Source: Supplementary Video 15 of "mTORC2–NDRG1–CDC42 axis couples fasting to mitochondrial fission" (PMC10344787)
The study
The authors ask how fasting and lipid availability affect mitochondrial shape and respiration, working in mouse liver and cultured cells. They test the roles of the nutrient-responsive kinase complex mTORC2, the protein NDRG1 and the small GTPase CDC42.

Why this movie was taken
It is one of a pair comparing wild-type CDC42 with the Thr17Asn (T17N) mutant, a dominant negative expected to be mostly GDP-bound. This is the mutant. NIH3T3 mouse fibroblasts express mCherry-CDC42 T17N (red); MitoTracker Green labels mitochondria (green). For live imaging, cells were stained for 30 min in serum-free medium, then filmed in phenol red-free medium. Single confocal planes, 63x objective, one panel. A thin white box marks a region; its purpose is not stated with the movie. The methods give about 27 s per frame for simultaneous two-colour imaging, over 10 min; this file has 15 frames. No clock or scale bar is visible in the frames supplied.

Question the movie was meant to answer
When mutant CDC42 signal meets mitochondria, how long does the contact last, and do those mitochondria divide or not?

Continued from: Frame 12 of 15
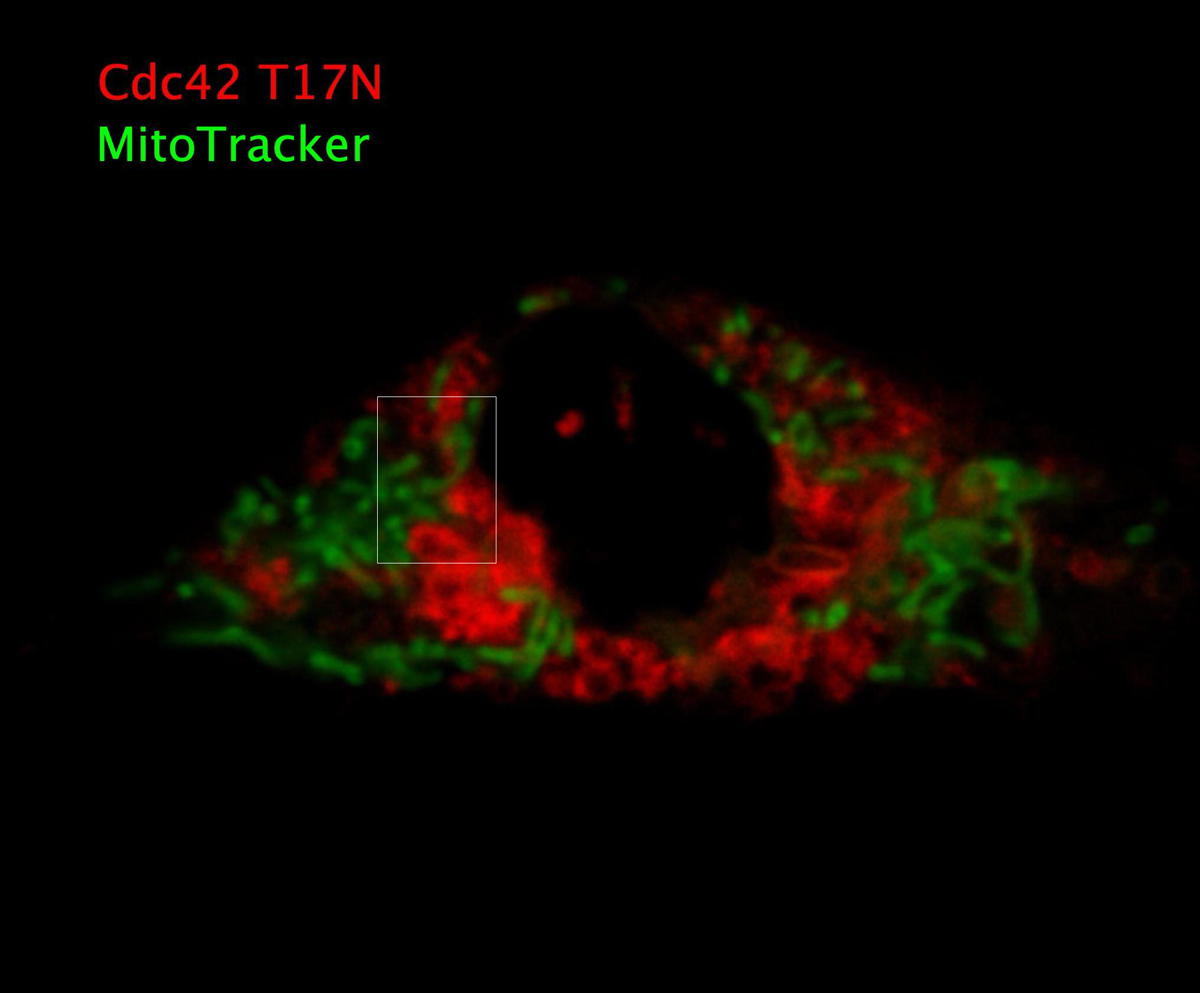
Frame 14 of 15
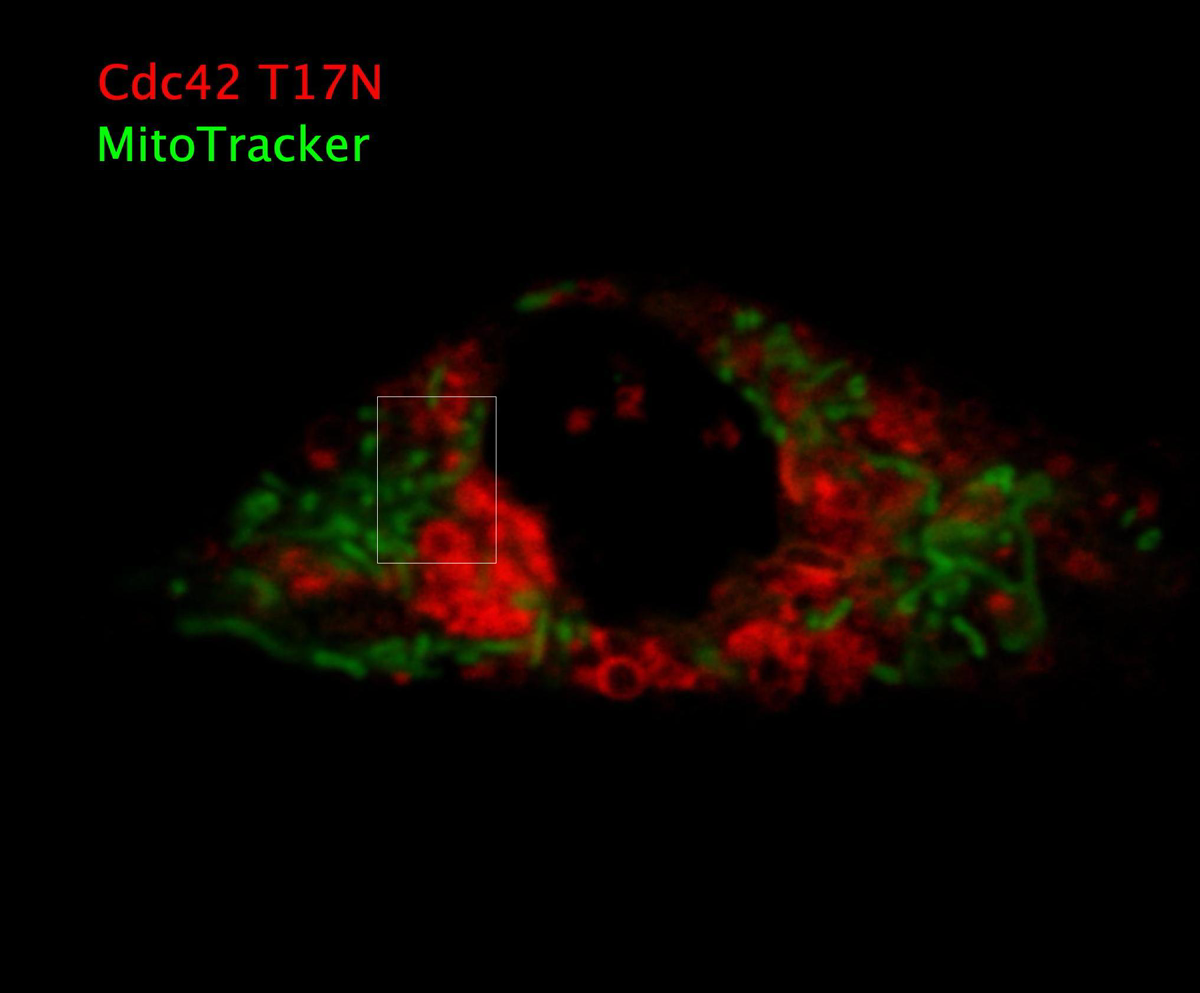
The lower boxed T17N compartment keeps its mitochondrial neighbours for about five minutes since frame 3. The gap in the arch over it fills with dim mitochondrial signal, so a lasting cut is not supported. The vesicle rounds up from an oval to a thick-walled ring, so its stretching was reversible, consistent with a soft vesicle deformed by crowded surroundings, though a changing cross-section could look the same. The tubule along the nucleus becomes dimmer and more beaded beside T17N membranes, which could be constriction or tilting out of plane.

Just outside the box, a hooked mitochondrion beside another T17N-lined vesicle resolves into two spots within about 27 seconds. Two bodies already lay side by side there before the hook appeared, so brief touching or overlap fits better than a new division. From the far end of the cell, the T17N-rich cluster has kept moving inward and now reaches under the boxed mitochondria toward the dense patch, as if vesicles were gathering there. A plane shift also contributes: T17N spots over the nucleus enlarge, and thin connecting tubules reappear among the shoulder rods while the ring-shaped mitochondrion loses its clear centre. Across the nucleus, branching tubules emerge more clearly and a long outer tubule remains intact, arguing against wholesale fragmentation.

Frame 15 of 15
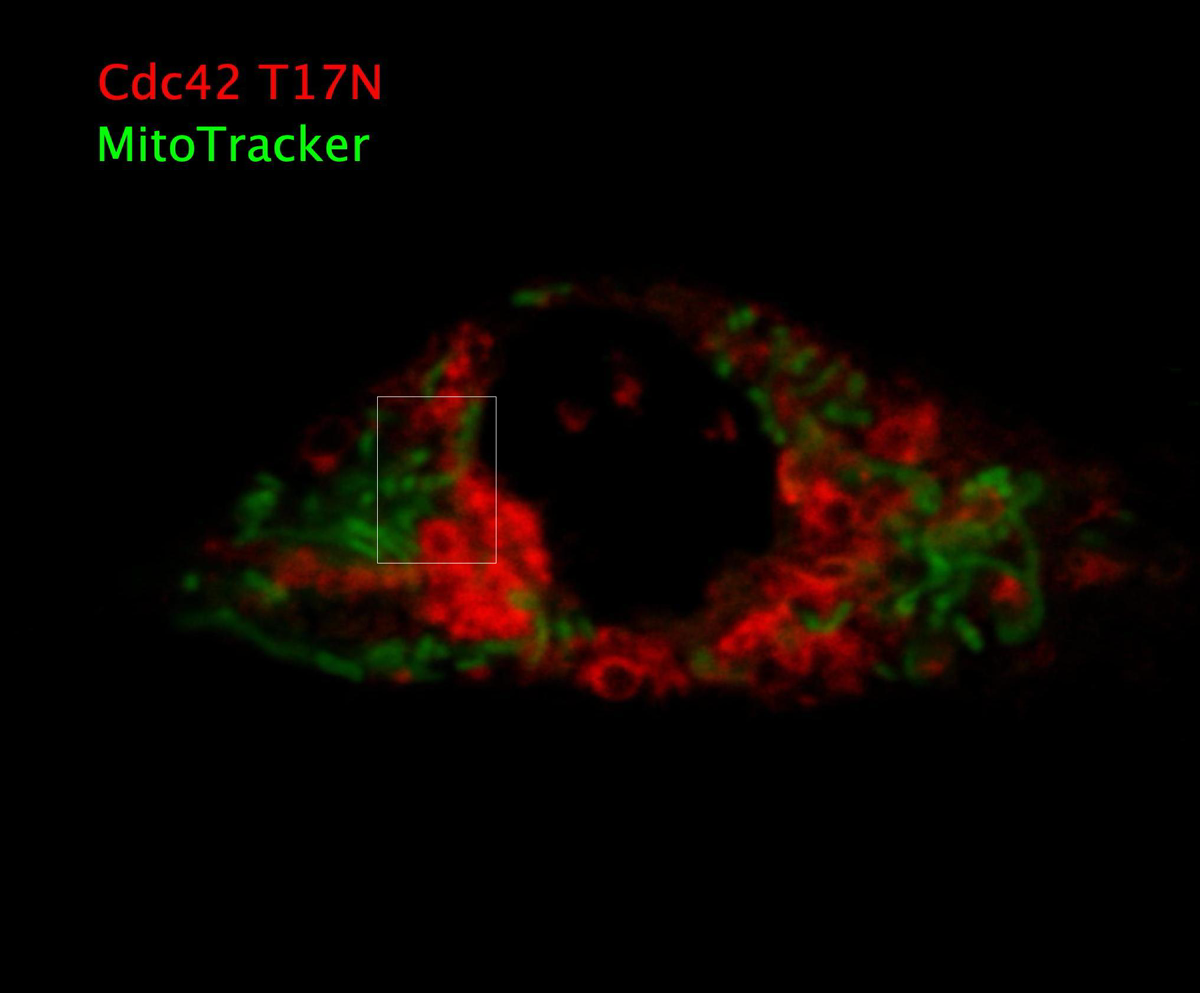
T17N membranes can stay beside mitochondria for minutes without a division I can confirm. The lower boxed compartment, still a thick-walled ring, has now kept its mitochondrial contact for about 5.4 minutes since frame 3, and the mitochondria over it again show no clear gap. The tubule along the nucleus is again a smoother rod, so the beading I noted in frame 14 was not a committed constriction; it probably flexed or tilted through the plane. Beneath the box, a band of T17N membrane now links the inward-moving cluster with the dense patch beside the nucleus, alongside bundled mitochondria.

Across the nucleus, the V-shaped mitochondrion wedged among T17N membranes remains joined at its bend, and the long outer tubule still curves around a T17N-positive spot. A mutant-lined ring becomes clearer among the membranes near the nuclear edge, by swelling or entering the plane.

Prolonged contact with few convincing cuts would fit a need for active CDC42, perhaps through actin, to turn contact into division; in other cells, actin assembling on mitochondria promotes DRP1-dependent fragmentation [PMC5056443]. The link to CDC42 here is a guess: the shoulder candidate remains unresolved, and only comparison with wild-type CDC42 can attribute this behaviour to the mutation.

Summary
In this fibroblast, CDC42 T17N sits on hollow vesicles and a dense juxtanuclear cluster, among mitochondria that continually bend, slide and rearrange. At 27 s per frame, the file spans about 6.3 minutes. From the start, mitochondria abut mutant membranes. In the box, an upper vesicle lies within a mitochondrial curl until about 2.3 minutes (frame 6); the curl then comes apart into a rod and a hook (frame 8), which look joined again by frame 12. A lower compartment, under a mitochondrial arch from about 0.9 minutes (frame 3), keeps mitochondria beside it to the end, while it becomes oval and rounds up again. A gap in that arch shows in frames 10–12 and then fills with dim signal. Across the nucleus, a bright vesicle fades by about 4 minutes (frame 10), but its neighbouring tubule stays continuous. Long tubules persist, yet shorter rods and beads become common at the nuclear shoulder and boxed side. MitoTracker loses about 60% of its signal while T17N barely changes, so bleaching or dye loss, defocus and division are hard to separate. Crowding, tethering or both could maintain the contacts.

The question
Partly answered. Contacts range from about two minutes (upper boxed vesicle, frames 1–6) to at least 5.4 (lower boxed compartment, frames 3–15); the latter is a minimum because the movie ends with it in place. Neither gives a division I can confirm: both show a mitochondrial break beside the vesicle (upper from frames 7–8, lower in frames 10–12), but both breaks later close or blur, as re-fusion or movement through the plane would explain. The shoulder rods (frame 10) remain the other candidate. The pair just outside the box (frame 14) was already two bodies before it briefly looked joined. So long contact often passes without confirmed division, though T17N does not demonstrably abolish it.

In the companion wild-type movie (Supplementary Video 14), the boxed tubule parts from its end bead beside CDC42 signal between frames 3 and 4; the gap stays open for several frames, though the bead dims. CDC42 signal also remains near that tubule for all 12 frames, so lasting proximity is not unique to the mutant. One cell of each kind cannot show that T17N prolongs contact or blocks division; that needs counts from many cells.

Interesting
A T17N-rich cluster at one end of the cell moves toward the nucleus by about half a nuclear width, while the nucleus stays put, and a band of mutant signal joins it to the juxtanuclear patch by frame 15. The patch also spreads along the nuclear edge late in the movie (frames 11–15), without an overall gain in T17N signal. Vesicles may be carried in along microtubules to the Golgi or recycling endosomes, or the cell end may be retracting. I am fairly sure of the movement, unsure of its cause. Z-stacks with Golgi and endosome markers, plus microtubule depolymerisation, would test this.

Mitochondria repeatedly curve around rounded compartments, some T17N-lined (frames 1, 4, 12 and 15). This could be adhesion or flexible tubules confined by vacuoles. The loops are clear; adhesion is a guess. Proximity labelling, electron tomography, or vesicles lacking CDC42 as a control would help.

Small T17N spots persist within the nuclear outline, with three in frame 15. They could be membranes above or below the nucleus, or in nuclear invaginations; true nuclear protein seems less likely. I am confident they persist, not where they lie. Z-stacks with a nuclear envelope marker would decide.

